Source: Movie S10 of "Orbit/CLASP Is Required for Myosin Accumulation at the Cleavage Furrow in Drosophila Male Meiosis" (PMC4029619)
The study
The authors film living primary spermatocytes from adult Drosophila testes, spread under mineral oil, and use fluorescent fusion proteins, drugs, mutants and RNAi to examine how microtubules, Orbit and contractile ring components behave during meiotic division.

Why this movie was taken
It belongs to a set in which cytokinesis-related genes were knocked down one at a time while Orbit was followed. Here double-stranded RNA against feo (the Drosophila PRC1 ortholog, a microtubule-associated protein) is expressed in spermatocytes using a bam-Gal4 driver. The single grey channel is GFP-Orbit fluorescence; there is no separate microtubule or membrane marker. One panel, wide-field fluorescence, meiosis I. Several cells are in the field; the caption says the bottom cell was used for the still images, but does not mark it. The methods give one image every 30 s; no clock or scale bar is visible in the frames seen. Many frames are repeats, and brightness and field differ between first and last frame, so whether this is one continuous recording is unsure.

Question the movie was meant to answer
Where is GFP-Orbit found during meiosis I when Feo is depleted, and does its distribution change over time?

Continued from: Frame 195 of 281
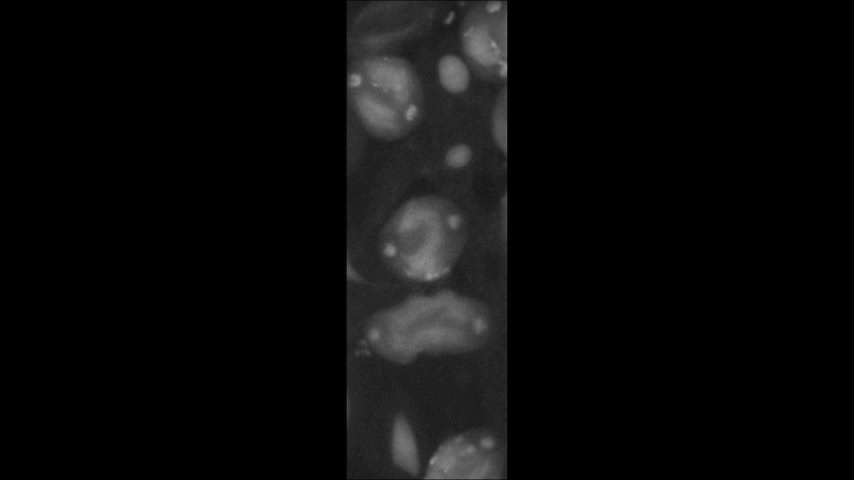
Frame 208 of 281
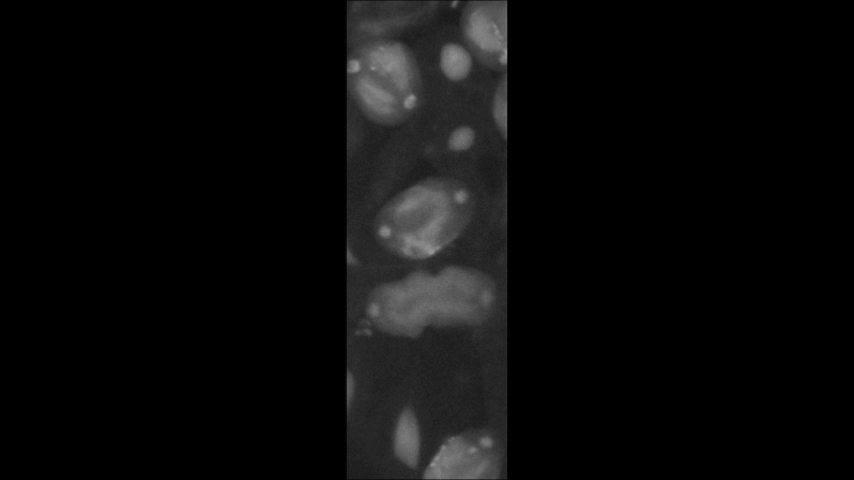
The central spermatocyte now seems to be starting cleavage while still elongating. Its Orbit-marked poles move apart by roughly another 7-8%. The dip on one side deepens until it roughly faces the older notch, and the waist between them narrows by about a tenth. Paired ingression at mid-cell favours a contractile furrow over the simple buckling I considered, though it is still shallow. The GFP-Orbit strands draw closer at the waist and the dim core blurs, but no compact equatorial band forms. Peripheral and interior microtubules are known to coalesce as a normal furrow ingresses in these cells (PMC8870657); here they may simply be squeezed together, although focus may contribute.

The round cell above it has probably entered anaphase B: its poles separate by nearly 20% in two steps, and the cell becomes oval along that axis. Its hooked Orbit band opens into long strands flanking a dim core, repeating the central cell's earlier pattern. The cell with doublet poles keeps its pole spacing, so it has not visibly begun elongating.

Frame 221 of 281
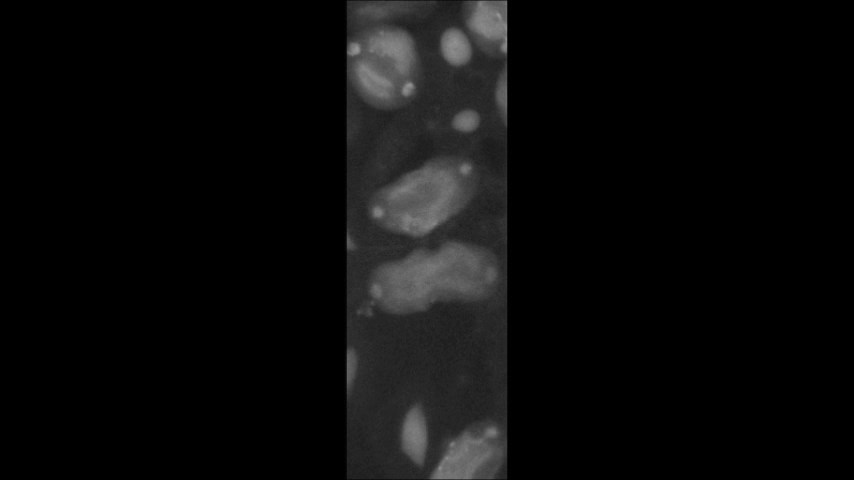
The central spermatocyte's cleavage has stalled rather than advanced. Its Orbit-marked poles hold their spacing to within about 1%, so elongation has nearly ended, and its waist does not narrow further: one dip sharpens, then becomes shallower, while the opposite notch widens. That weakens the contractile-furrow reading I favoured, although a furrow failing to sustain contraction would fit Feo loss. GFP-Orbit now crosses the waist as a diffuse oblique zone between dimmer patches in each half, probably because the strands have come together there, but no compact band forms.

The cell above is in clear anaphase B: its poles separate by about 16% in two steps, and it stretches and narrows along that axis. Its Orbit strands lengthen around a dim core, again without an equatorial band, so the pattern repeats in a second cell, still with no control beside it.

The cell with doublet poles keeps its spacing, and its Orbit stays split into two masses flanking a dim gap, so it has not visibly begun elongating.

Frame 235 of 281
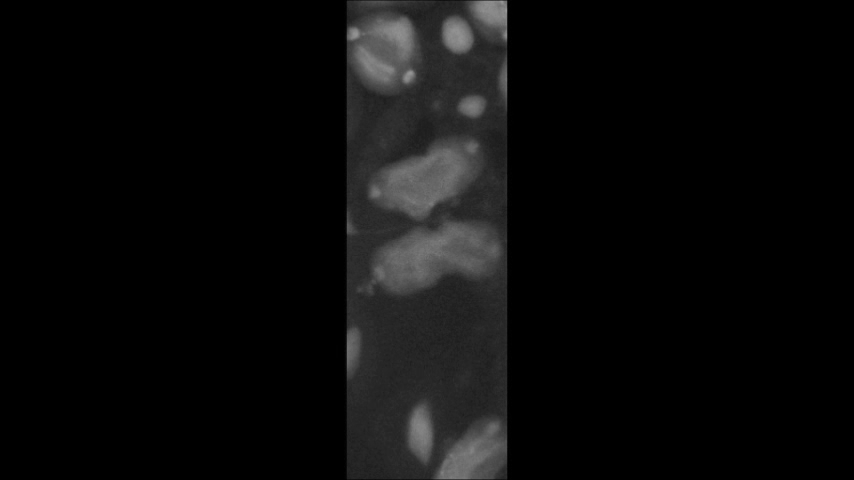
The upper anaphase cell is now following the central spermatocyte into cortical deformation while it is still elongating. Its Orbit-marked poles separate by about another 11% in two steps. A dip forms at mid-cell on one side, while the opposite edge bulges with a new notch beside it, much as the central cell did earlier. The recurrence suggests a reproducible cortical response as anaphase B ends, either weak furrowing or bending as the spindle pushes.

The central cell's poles stay at nearly constant spacing. One notch deepens and widens while the other becomes shallower, so the waist narrows by only about 5%, and contraction remains lopsided and slow. GFP-Orbit strands converge at the waist and splay around a dim core in one half, probably microtubule bundles or membranes gathered by the narrowing. They form no compact band, which fits poor overlap bundling without Feo.

The doublet-pole cell remains round, with no clear elongation. The cell that carried the peripheral Orbit fragments, now mostly out of the field, loses them, and its Orbit smooths into strands toward its visible pole; it may be leaving metaphase too, but its other pole cannot be seen.

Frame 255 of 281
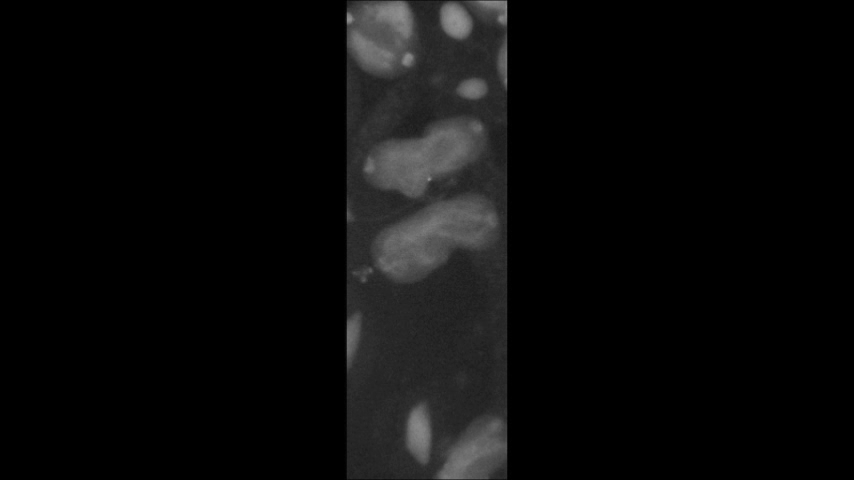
The upper anaphase cell is furrowing unevenly as its elongation slows, while the central spermatocyte loses part of its constriction. In the upper cell, the Orbit-marked poles separate by only about another 5%, while the mid-cell dip and the opposite notch deepen and the waist narrows by roughly 15%. This favours real cortical contraction over bending alone. A faint GFP-Orbit spot at the notch sharpens into a bright focus. Peripheral microtubule ends gathering at the ingressing cortex could produce it, although focus or an attached particle could too.

In the central cell, the dip on one side flattens early and stays smooth, leaving a one-sided notch, with pole spacing nearly constant. Its Orbit strands run through the waist into both halves, with no compact equatorial band. The partial relaxation supports my earlier stalled-cleavage reading and fits poor central-spindle support after Feo loss, though no control is present.

The doublet-pole cell keeps its pole spacing and has not begun elongating.

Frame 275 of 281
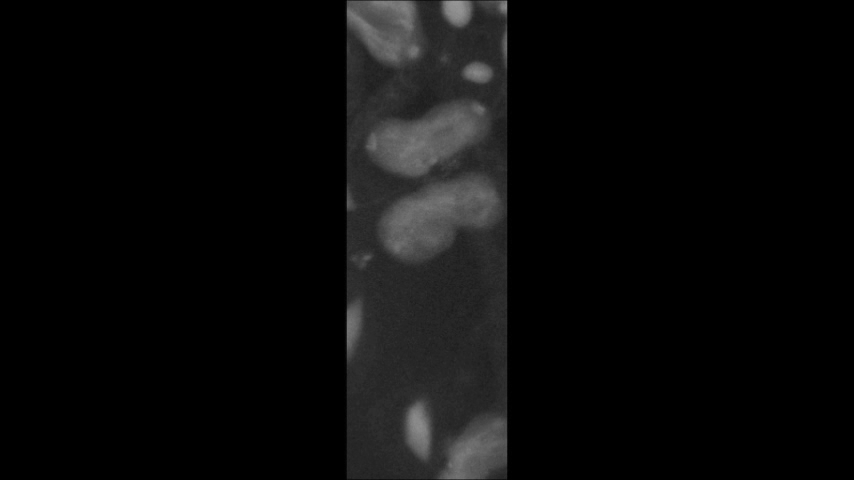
The upper anaphase cell is losing its constriction much as the central spermatocyte did, so its cleavage also seems not to be sustained. Its Orbit-marked poles hold their spacing, while the lobe beside the notch sinks back, both indentations become shallower and the waist widens slightly. The GFP-Orbit focus at the notch fades to a faint spot. Weakened cortical contraction after poor central-spindle support would fit, but relaxation of a buckled cortex remains possible, and so does a focus shift, which weakens my reading of the previous narrowing as real contraction.

The central cell keeps its one-sided notch without cleaving. Its Orbit strands blur into a diffuse interior, perhaps as late-anaphase microtubules disassemble, though focus may contribute. Neither cell forms a compact equatorial band.

The doublet-pole cell has probably begun anaphase B. Its poles move apart by about a tenth in the first step, before one leaves the field. The cell then tapers toward the pole still in view, which moves outward relative to neighbouring cells, and Orbit strands straighten around a dim core. It therefore enters the same flanking-strand pattern as the other two, but how far it elongates cannot be measured.

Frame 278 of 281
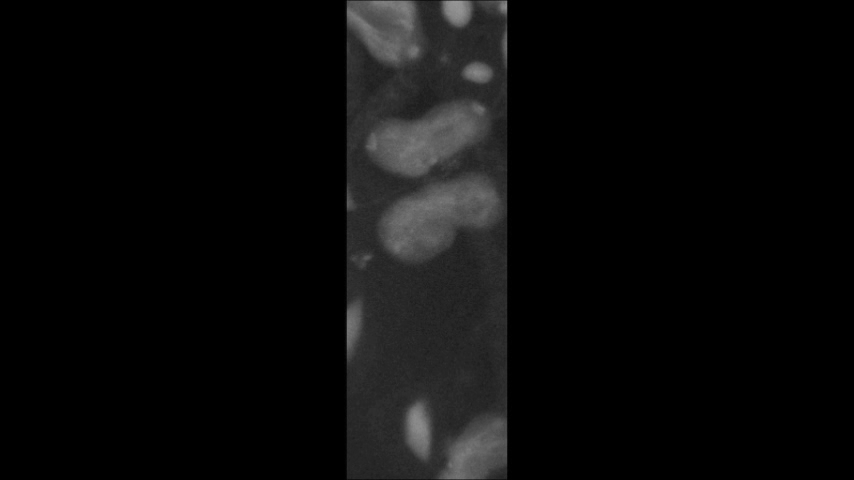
The spermatocytes did not visibly change over this interval: these frames are repeats of one image, so they carry no evidence that cleavage is stably arrested rather than simply not sampled.

The state they leave us with is still informative. Two late-anaphase cells have well-separated Orbit-marked poles and a lopsided, shallow waist, and neither has divided. GFP-Orbit remains at the poles and spread diffusely through the interior, with faint strands but no compact equatorial band. In the same study's control recording, Orbit (tagged with mRFP) gathers into a band at the cleaving equator, and GFP-Orbit still concentrates at mid-cell when anillin or myosin heavy chain is depleted. So its failure to gather here is not a general result of a faulty contractile ring, and lost antiparallel bundling without Feo is the likelier cause, although knockdown was not measured. The weak furrow is less securely explained: in cultured fly cells, furrows form and ingress after feo RNAi (PMC1894651). The doublet-pole cell keeps its tapered end and Orbit strands around a dim core, which neither adds to nor weakens its probable anaphase B.

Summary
Orbit/CLASP stabilises spindle microtubules, and Feo normally crosslinks the antiparallel overlap of the central spindle. The cells are unsynchronised. Undivided spermatocytes show Orbit around intact nuclei (frames 1–75), and one gains paired bright sites, probably asters, by 28–35 that sharpen to 75 as its rim becomes uneven. Dividing cells look prometaphase- or metaphase-like up to about 155. Orbit marks the poles and interior puncta, probably kinetochores, that rearrange without forming a lasting plate, while the cells round up and the central cell's poles draw about a fifth closer (35–108). That cell then enters anaphase: its poles separate by about 40% between 161 and 181, and by roughly 80% in all by 221. The cell above follows, clearly by 208–221. Orbit then lies in long strands flanking a dim core. Shallow, lopsided indentations form in the first cell from 191–208 and in the second by 235. Each partly relaxes (235–255 and 255–275), and neither cell has divided by 278. A third cell probably begins anaphase by 261–275. The file holds 42 distinct images, each repeated six or seven times; at the stated 30 s per image that is about 20 minutes, with the main elongation (155–221) taking about 5. The same cells can be followed throughout, including across a recentring at 195.

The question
Largely answered for location. Under feo RNAi, GFP-Orbit is found around nuclei before division, at poles and on probable kinetochores and fibres before anaphase (1–155), then at poles and on strands that may be peripheral microtubules or spindle-wrapping membranes (161–255), and finally in a diffuse interior pool (275–278). Its distribution therefore changes with stage. The band across one spindle at 28–35 came long before anaphase, with pole spacing unchanged. In the two elongated cells, Orbit never forms a compact equatorial band (181–278); at most it is about a fifth brighter, diffusely, at the narrowed waist (221). In the same study's control movie mRFP-Orbit forms a band at the cleaving equator, and GFP-Orbit gathers at mid-cell after anillin or myosin heavy chain depletion, so the absence here fits a specific need for Feo. The movie has no microtubule marker or measure of knockdown, and it ends before a very late band can be excluded.

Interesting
1. Constrictions appear, then partly relax, in two cells (191–278). By outline, the waist recovers by about a tenth in the first cell and somewhat less in the second. Contraction may start but not be sustained; cortical buckling or focus could look similar. In cultured fly cells furrows ingress after feo RNAi (PMC1894651), so spermatocytes may depend on Feo differently. Moderate confidence. Film myosin light chain or anillin with a membrane marker, beside controls, until cleavage succeeds or fails.

2. At least two prometaphase-like cells carry a bright Orbit crescent beside their puncta (about 41–55); in one it becomes a bar, a frayed patch and an arc, then fragments (48–161) and is lost by 235. It could be a microtubule bundle or residual envelope; B-type lamin is known to persist around the meiosis I spindle (PMC5004606). That the structure is real is fairly certain, its identity is not, and focus affects its shape. Co-image tubulin and lamin or an ER marker, and test whether colchicine removes it.

3. Puncta stay unaligned, often nearer one pole (61–161), and the first cell to divide spends at least about 11 minutes of the recording before anaphase. Chromosome alignment may be slow, or this may be normal in these cells; the GFP-Orbit level or RNAi could also contribute. Low confidence. Time nuclear envelope breakdown to anaphase with kinetochore and chromosome markers in control and feo RNAi cells.

